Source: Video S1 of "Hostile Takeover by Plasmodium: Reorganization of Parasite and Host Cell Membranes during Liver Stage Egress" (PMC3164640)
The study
P. berghei grows inside a parasitophorous vacuole in a liver cell and forms many merozoites, which leave in membrane-wrapped packets called merosomes. Infected cells in culture also detach from the dish. The authors label parasite and host membranes and film live cells to ask where the membrane around merosomes and detached cells comes from: the parasite membrane, the parasitophorous vacuole membrane (PVM) or the host cell membrane.

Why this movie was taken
It follows the PVM late in the liver stage. The host cells are HepG2 human liver cells expressing GFP (green, host cell). They are infected with P. berghei expressing Exp1, a PVM protein, fused to mCherry (red) under a liver stage-specific promoter. Single-panel live confocal line-scanning movie, started at 62 hours post infection; the printed clock runs from 0.00 to 13.32 h over 50 frames, about 16 min apart. Scale bar 10 µm.

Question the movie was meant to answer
What happens to the PVM label and to the infected host cell over this period, and where are the red and green signals found at each time?

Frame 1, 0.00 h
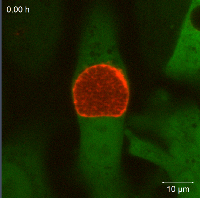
A single liver-stage *Plasmodium berghei* parasite occupies the middle of an elongated HepG2 cell, enclosed in its parasitophorous vacuole. The parasitophorous vacuole membrane (PVM) formed from host membrane at invasion, and the parasite then remodelled it with its own proteins, such as Exp1. It separates the growing schizont from host cytoplasm while allowing small nutrients through. From other work, the schizont replicates its DNA many times, then its plasma membrane folds inward to form thousands of merozoites. The PVM then breaks down, mixing merozoites with host cytoplasm before the cell detaches and merosomes bud. The movie tests whether Exp1-mCherry stays around the parasites or is lost, and whether host GFP enters their compartment.

At 62 h after infection, the barrier still looks intact. Exp1-mCherry forms a continuous rim around a parasite about 18 µm across, and host GFP stops at that rim, though the parasite's own membrane also excludes it. The thicker stretch on one side is probably folded PVM or attached membrane extensions. The fine mesh inside is probably Exp1 in the parasite's secretory pathway or on infolded membranes; separate merozoites cannot be resolved. The host is still stretched out and evenly filled with GFP, its cytoplasm thinned to a sliver beside the parasite, so it appears attached and its plasma membrane sealed.

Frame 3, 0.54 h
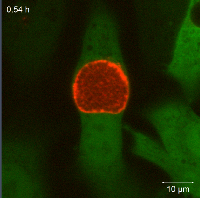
The schizont is still sealed inside its vacuole, and about half an hour brings no sign of PVM breakdown. Exp1-mCherry remains a continuous rim with its thick stretch on the same side, so that membrane accumulation is a stable feature, not a passing fold. Host GFP still stops at the rim, and the parasite keeps its width of about 18 µm, so neither swelling nor shrinkage is measurable.

The fine internal Exp1 pattern differs from frame to frame, which could reflect moving secretory membranes or a slightly different optical slice; it does not show merozoites separating. The host stays elongated and evenly filled with GFP, without rounding or blebbing, so it probably remains attached and its plasma membrane intact. An uninfected neighbour reshapes the tip of its process from blunt to thin, showing that the surrounding HepG2 cells are alive and motile, so the infected cell's stability is unlikely to reflect a culture that has shut down.

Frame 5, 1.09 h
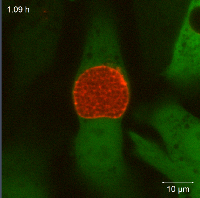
The PVM still holds as a barrier, but Exp1-mCherry is now distributed less unevenly between the rim and the parasite interior. Over about half an hour the rim thins and its thick stretch shrinks, while the interior brightens by roughly a quarter and becomes a mesh of distinct puncta. Exp1 may be collecting on internal secretory or infolding membranes, which would fit a schizont dividing its cytoplasm. However, vesicles in neighbouring cells also look different, so a shifted optical slice could explain much of this. The mesh alone does not show separate merozoites.

A faint Exp1 haze persists in the host cytoplasm just outside the thick stretch, supporting the idea of PVM extensions there. The rim remains continuous, host GFP is still largely kept out, and the parasite keeps its width, arguing against rupture. The host cell broadens modestly where its nucleus lies against the parasite, without rounding or blebbing, so it is probably still attached.

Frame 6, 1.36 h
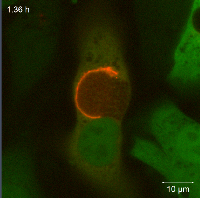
The PVM has ruptured, and the vacuole and host cytoplasm are exchanging contents. Within about 16 minutes Exp1-mCherry goes from a complete rim to an open cup. The remaining membrane has two free ends, one ending in a thick fold, probably where it has recoiled or gathered, and no labelled rim remains between them. The opening is too large for a shifted optical slice to explain.

The interior puncta vanish and interior mCherry falls by more than half, as diffuse mCherry fills the host cytoplasm at both ends of the cell but not its neighbours. It is still mostly kept out of the host nucleus, which GFP enters freely. The released label may be large or membrane-bound, or too recently released to have equilibrated.

Host GFP moves the other way. Its level inside the parasite mass jumps from about 28% to 46% of the adjacent host level, equally on the covered and open sides. GFP influx of this kind has been used as a readout of PVM rupture (PMC4364735). The mass keeps its width, and the host remains elongated, without blebs, so its plasma membrane appears to hold.

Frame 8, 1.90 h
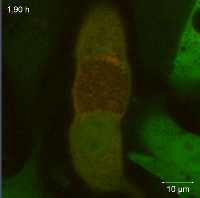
The PVM is now being dismantled, not just left open, and the parasite mass shows itself to be divided. Within about 16 minutes, the open Exp1-mCherry cup breaks into patches along its old course, and by 1.90 h only dim puncta and a fading cluster remain where the thick fold lay. Total mCherry in the slice stays about level, so the membrane has probably vesiculated and its label dispersed more than it has been destroyed.

Without this boundary, the parasite mass loses its round outline and moulds to the host's sides and nucleus. From 1.63 h it is granular throughout: dark spots little more than 1 µm across lie in a mesh of GFP, which reaches about 54% of the host level by 1.90 h. Their grain matches that of labelled merozoites in a companion movie of this study, so most are probably single merozoites or small groups bathed in host cytosol.

Diffuse mCherry enters the host nucleus progressively, from about 0.55 to 0.67 of the cytoplasmic level. At least some is therefore probably soluble. Exp1's C-terminus is thought to face the host cytosol (PMC6771729), so a cleaved tail is possible if it carries the tag; a leaky nuclear envelope or shifted slice could contribute.

The host's far end becomes blunt and sharply bounded, consistent with early retraction, but a process remains at the opposite end. GFP retention and the absence of blebs suggest an intact plasma membrane.

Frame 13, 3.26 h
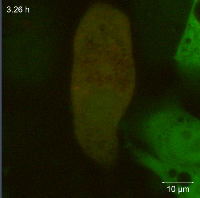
The parasite mass is breaking up as host cytoplasm continues to fill it, the expected result of losing the PVM. GFP within the mass climbs from about 54% of the host level at 1.90 h to 65% at 2.72 h and 84% at 3.26 h. Mixing that began at rupture thus speeds up after 2.7 h, when the evenly granular mass loosens into ragged clusters with a GFP-rich patch near the middle. The granules are probably merozoites or small groups of them, moving apart as host cytosol spreads between them, although parasites leaving the optical slice would look similar.

The last Exp1-mCherry patches fade to a few dim puncta, with no rim re-forming, while diffuse mCherry persists throughout the host.

The host withdraws its remaining process within about 16 minutes, then shortens from about 58 to 50 µm, drawing nucleus and parasites toward its blunt end. This suggests adhesion is failing, but detachment is not shown. Its GFP dims slightly; the smooth outline and lack of any sudden drop argue against plasma membrane rupture. A GFP body about 4 µm across slides along its flank from 2.45 to 2.99 h, but it has almost no mCherry, so it probably belongs to a neighbour rather than being shed by this cell.

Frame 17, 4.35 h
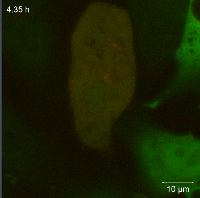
The parasites are probably spreading through the host cytoplasm, but unevenly. The dark granules still form a mass at 3.53 h, then lose contrast, and by 4.35 h scattered dark spots lie in nearly even GFP, with one denser cluster left against a flank. Dark granules also appear in the narrower retracting end by 3.80 h, beyond the nucleus. That fits merozoites moving apart into the host cytosol after loss of the PVM, although host vesicles could look alike. The host nucleus also becomes harder to distinguish over the same period, so a changed optical slice through a thickening cell may explain part of it. Parasite death or digestion cannot be excluded.

Exp1-mCherry persists as a few puncta, probably PVM remnants, over a diffuse signal confined to this cell, and no new labelled membrane forms around the parasites.

The host keeps shortening slowly: its narrower end draws in by about 4 µm, mostly by 4.08 h, while the body widens slightly. This looks like continued loss of adhesion without completed rounding or visible merosome budding. Its sharp outline and a GFP loss of only about a tenth suggest an intact plasma membrane, while neighbours still move and extend processes.

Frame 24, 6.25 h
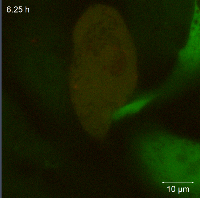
The infected host cell keeps letting go slowly, rounding its contour without yet becoming a sphere. Its angular shoulders smooth out by about 5.4 h, and the narrower end tapers and draws in by roughly 3–4 µm, giving a blunt oval. This fits further loss of adhesion and cortical tension reshaping the cell. The sharp edge and retained GFP still suggest a sealed plasma membrane.

Inside, only a few Exp1-mCherry puncta remain, while the diffuse signal stays. The cluster on one flank, about 5 µm across, persists: its GFP is about 30% below its surroundings, but its mCherry is almost level with them. It is probably a group of parasites or residual parasite material carrying some mCherry of its own, so the dispersal I proposed at 4.35 h is at least incomplete. Individual merozoites remain unresolved.

A smooth body about 6 µm across passes more than 10 µm beyond the retracting end from 4.6 to 5.4 h. It carries both GFP and diffuse mCherry, unlike the neighbours, so it probably came from an infected cell, either this one or one outside the field. It could be a merosome or an empty bleb, and no budding is seen.

A neighbour's process leaves the focal plane, then returns and extends to the infected cell's flank by about 6 h, with no visible exchange of label.

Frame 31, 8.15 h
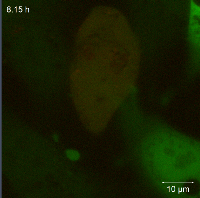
The infected cell has nearly stalled in a half-retracted state: over almost two hours it shortens by only about 2 µm, as its narrower end tapers further. Adhesion or contact with neighbours probably still restrains it, so detachment remains unproven. Its sharp edge and retained GFP and diffuse mCherry argue for a sealed plasma membrane.

The parasite material is not dispersing evenly. The GFP-poor patch persists, and a second becomes clear across the cell from about 6.8 h, with faint dark arcs between them. Both exclude about 30% of the GFP while mCherry stays close to the surrounding level, with a few Exp1-mCherry puncta at their edges. They are probably parasite clusters or debris, perhaps gathered around the host nucleus; no PVM rim re-forms. Small dark spots elsewhere could be host vacuoles or merozoites.

One neighbour's process swells at its tip, then withdraws between 7.07 and 7.61 h, while another neighbour reaches the same flank. A GFP-bright body about 4 µm across appears nearby by 7.61 h, but it lacks visible mCherry, so it is more likely a neighbour's process or fragment than a merosome. A much fainter, roughly 2.5 µm body seen farther off at 7.3–7.6 h does carry both labels and may be infected-cell debris.

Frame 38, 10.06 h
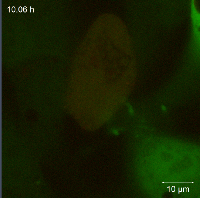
The infected cell resumes slow remodelling, redistributing its contents as it shortens by about 3 µm. Its tapered end becomes blunt and broad-shouldered, mostly by 9.5 h, while the opposite end narrows. Local loss of adhesion and cortical contraction could drive this, but without a sphere or merosome buds, detachment remains unproven. Its outline softens by 10.06 h, perhaps from lifting out of focus, while both labels continue a slow, parallel decline. The absence of a sudden loss still suggests a sealed plasma membrane.

The two GFP-poor patches give way to one irregular, granular region about 10–12 µm long, dark in both labels by 9.78 h. Parasites or debris may be gathering, or the slice may now show their connection. A small cluster of Exp1-mCherry puncta sits beside this material from about 8.4 to 9.8 h and is almost gone by 10.06 h, so PVM remnants gather briefly but no rim re-forms.

The GFP-bright body shows a faint stalk toward a neighbour at 8.70 h and is gone by 9.24 h, supporting a neighbour's process. Another neighbour withdraws from the flank, then returns; bright GFP bodies there by 10.06 h lack visible mCherry, so they are probably protrusion tips, not merosomes.

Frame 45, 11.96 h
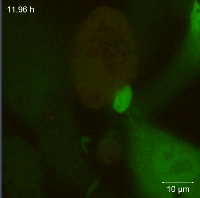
A packet of infected-cell cytoplasm may now lie free beside the cell, although its origin was not seen. A round, smooth body about 8 µm across comes into view about 17 µm beyond the retracting end by 10.87 h, moves about 7 µm toward the cell by 11.14 h, and then stays put about 10 µm away. It carries GFP and diffuse mCherry, which the neighbours lack, in a ratio fairly close to the infected cell's once stray neighbour GFP is allowed for. It is therefore a much better merosome candidate than the GFP-only bodies. It has no Exp1-mCherry rim, so its boundary is unlikely to be PVM and is probably host plasma membrane. It enters the slice already separate, so it could have been shed earlier, come from another infected cell, or be an empty bleb; no merozoites are resolved inside.

The infected cell shortens by about 5 µm, mostly between 10.33 and 10.60 h, and becomes a smoother oval with its GFP-poor region still inside. This fits release of part of its restrained end, but shedding of the body at that moment is not shown.

A GFP-bright body grows to about 9 µm against its flank, shifting from irregular to bilobed to oval. With almost no mCherry, it is probably a neighbour's protrusion.

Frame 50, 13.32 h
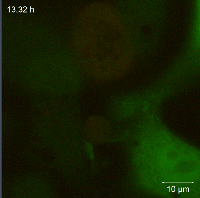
The infected cell is freeing its restrained end and drawing toward a rounder shape, as expected of a host cell losing adhesion. It shortens steadily from about 33 to 26 µm with little change in width, losing contact with the neighbour's protrusion between 12.50 and 12.77 h. It remains an oval in the imaged plane, so full detachment is still unproven. Its GFP and diffuse mCherry have both sunk to a little over 40% of their 1.90 h levels, while the bright neighbour keeps its GFP. Such a slow, matched decline could reflect bleaching without new synthesis, protein loss or degradation, or a cell lifting from focus. A sudden plasma membrane rupture is not seen, but slow leakage cannot be excluded. The GFP-poor parasite material becomes less sharply bounded, and no Exp1-mCherry rim returns, so PVM is unlikely to form the cell's outer membrane.

The candidate merosome keeps both labels and about the same size, but shifts about 8 µm toward the infected cell, mostly between 12.23 and 12.50 h. A neighbour's GFP-bright process overlaps it just before this jump, so it was probably pushed or pulled. It then stays put while the cell's end retreats another 3 µm, which argues against a short taut tether. Merozoites remain unresolved.

The GFP-bright body rounds up, branches and gives way to a dim sheet continuous with a neighbour, strongly supporting its identity as that cell's protrusion.

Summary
The PVM encloses the *P. berghei* schizont and separates it from host cytoplasm until the parasites are ready to leave. From 0.00 to 1.09 h it forms a continuous Exp1-mCherry rim around a parasite about 18 µm wide inside a stretched HepG2 cell. By 1.36 h the PVM has ruptured into an open cup; diffuse mCherry fills the host cytoplasm, and GFP within the parasite mass jumps from about 28% to 46% of the host level. By 1.63 h the mass is granular, probably merozoites in a mesh of host cytosol, and by 1.90 h only patches and puncta of membrane remain. The mass loosens most clearly from about 2.7 to 3.3 h. Meanwhile the host withdraws its process and shortens, probably because adhesion is failing. It retracts slowly from then on and is an oval about 26 µm long by 13.32 h. GFP and mCherry decline slowly together, without a sudden drop, so no plasma membrane rupture is seen. GFP-poor material, probably parasites or debris, persists inside. Round bodies carrying both labels pass at 4.6–5.4 h and appear by 10.87 h; they may be merosomes, but their origin is not seen.

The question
The movie answers this partly. It is clear on the PVM: Exp1-mCherry is a closed rim at 0.00–1.09 h, an open cup plus diffuse host signal at 1.36 h, and patches by 1.90 h. Afterwards it is a diffuse signal with a few puncta, and no rim re-forms. Host GFP is largely excluded at first, enters the parasite region in the same 16-minute step as rupture, rises to about 84% of the host level there by 3.26 h, and remains in the cell to the end at a falling level. Thus labelled PVM does not surround the retracting cell, which fits a host-derived outer membrane, although no plasma membrane marker is present. Retraction is clear (1.90–13.32 h), but detachment and merosome budding are not shown, and single merozoites are not resolved with certainty.

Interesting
1. Nuclear mCherry rises from about 0.23 of the cytoplasmic level at 1.36 h to 0.55 at 1.63 h and 0.87 by 2.45 h, much slower than free small proteins usually equilibrate. Exp1's C-terminus is thought to face the host cytosol (PMC6771729), so cleavage could release a soluble tagged fragment; gradual cleavage, a large fragment or a changing nuclear envelope could set the pace. Confidence in entry is high, in its cause low. Timed immunoblots, protease inhibitors and a large nuclear-excluded reporter would separate these.

2. The PVM opens beside its thick stretch, and the remaining free end there carries a fold. That region could be a weak point or a site where lytic proteins gather; a parasite phospholipase that localises to the PVM is known to aid rupture (PMC4364735). Confidence is low from one cell and one plane. Fast volumetric imaging of many ruptures, with tagged phospholipase and perforins, would show whether the site is predictable.

3. GFP-poor clusters remain for hours after PVM loss. Companion movies of this study also show merozoites staying grouped for hours, so persistence alone need not mean failure, although clustered merozoites were scored as abnormal in detached cells elsewhere (PMC4364735). Confidence that clusters persist is moderate, but their identity is uncertain. Labelled merozoite membranes and DNA, with a viability or infectivity test, would decide.

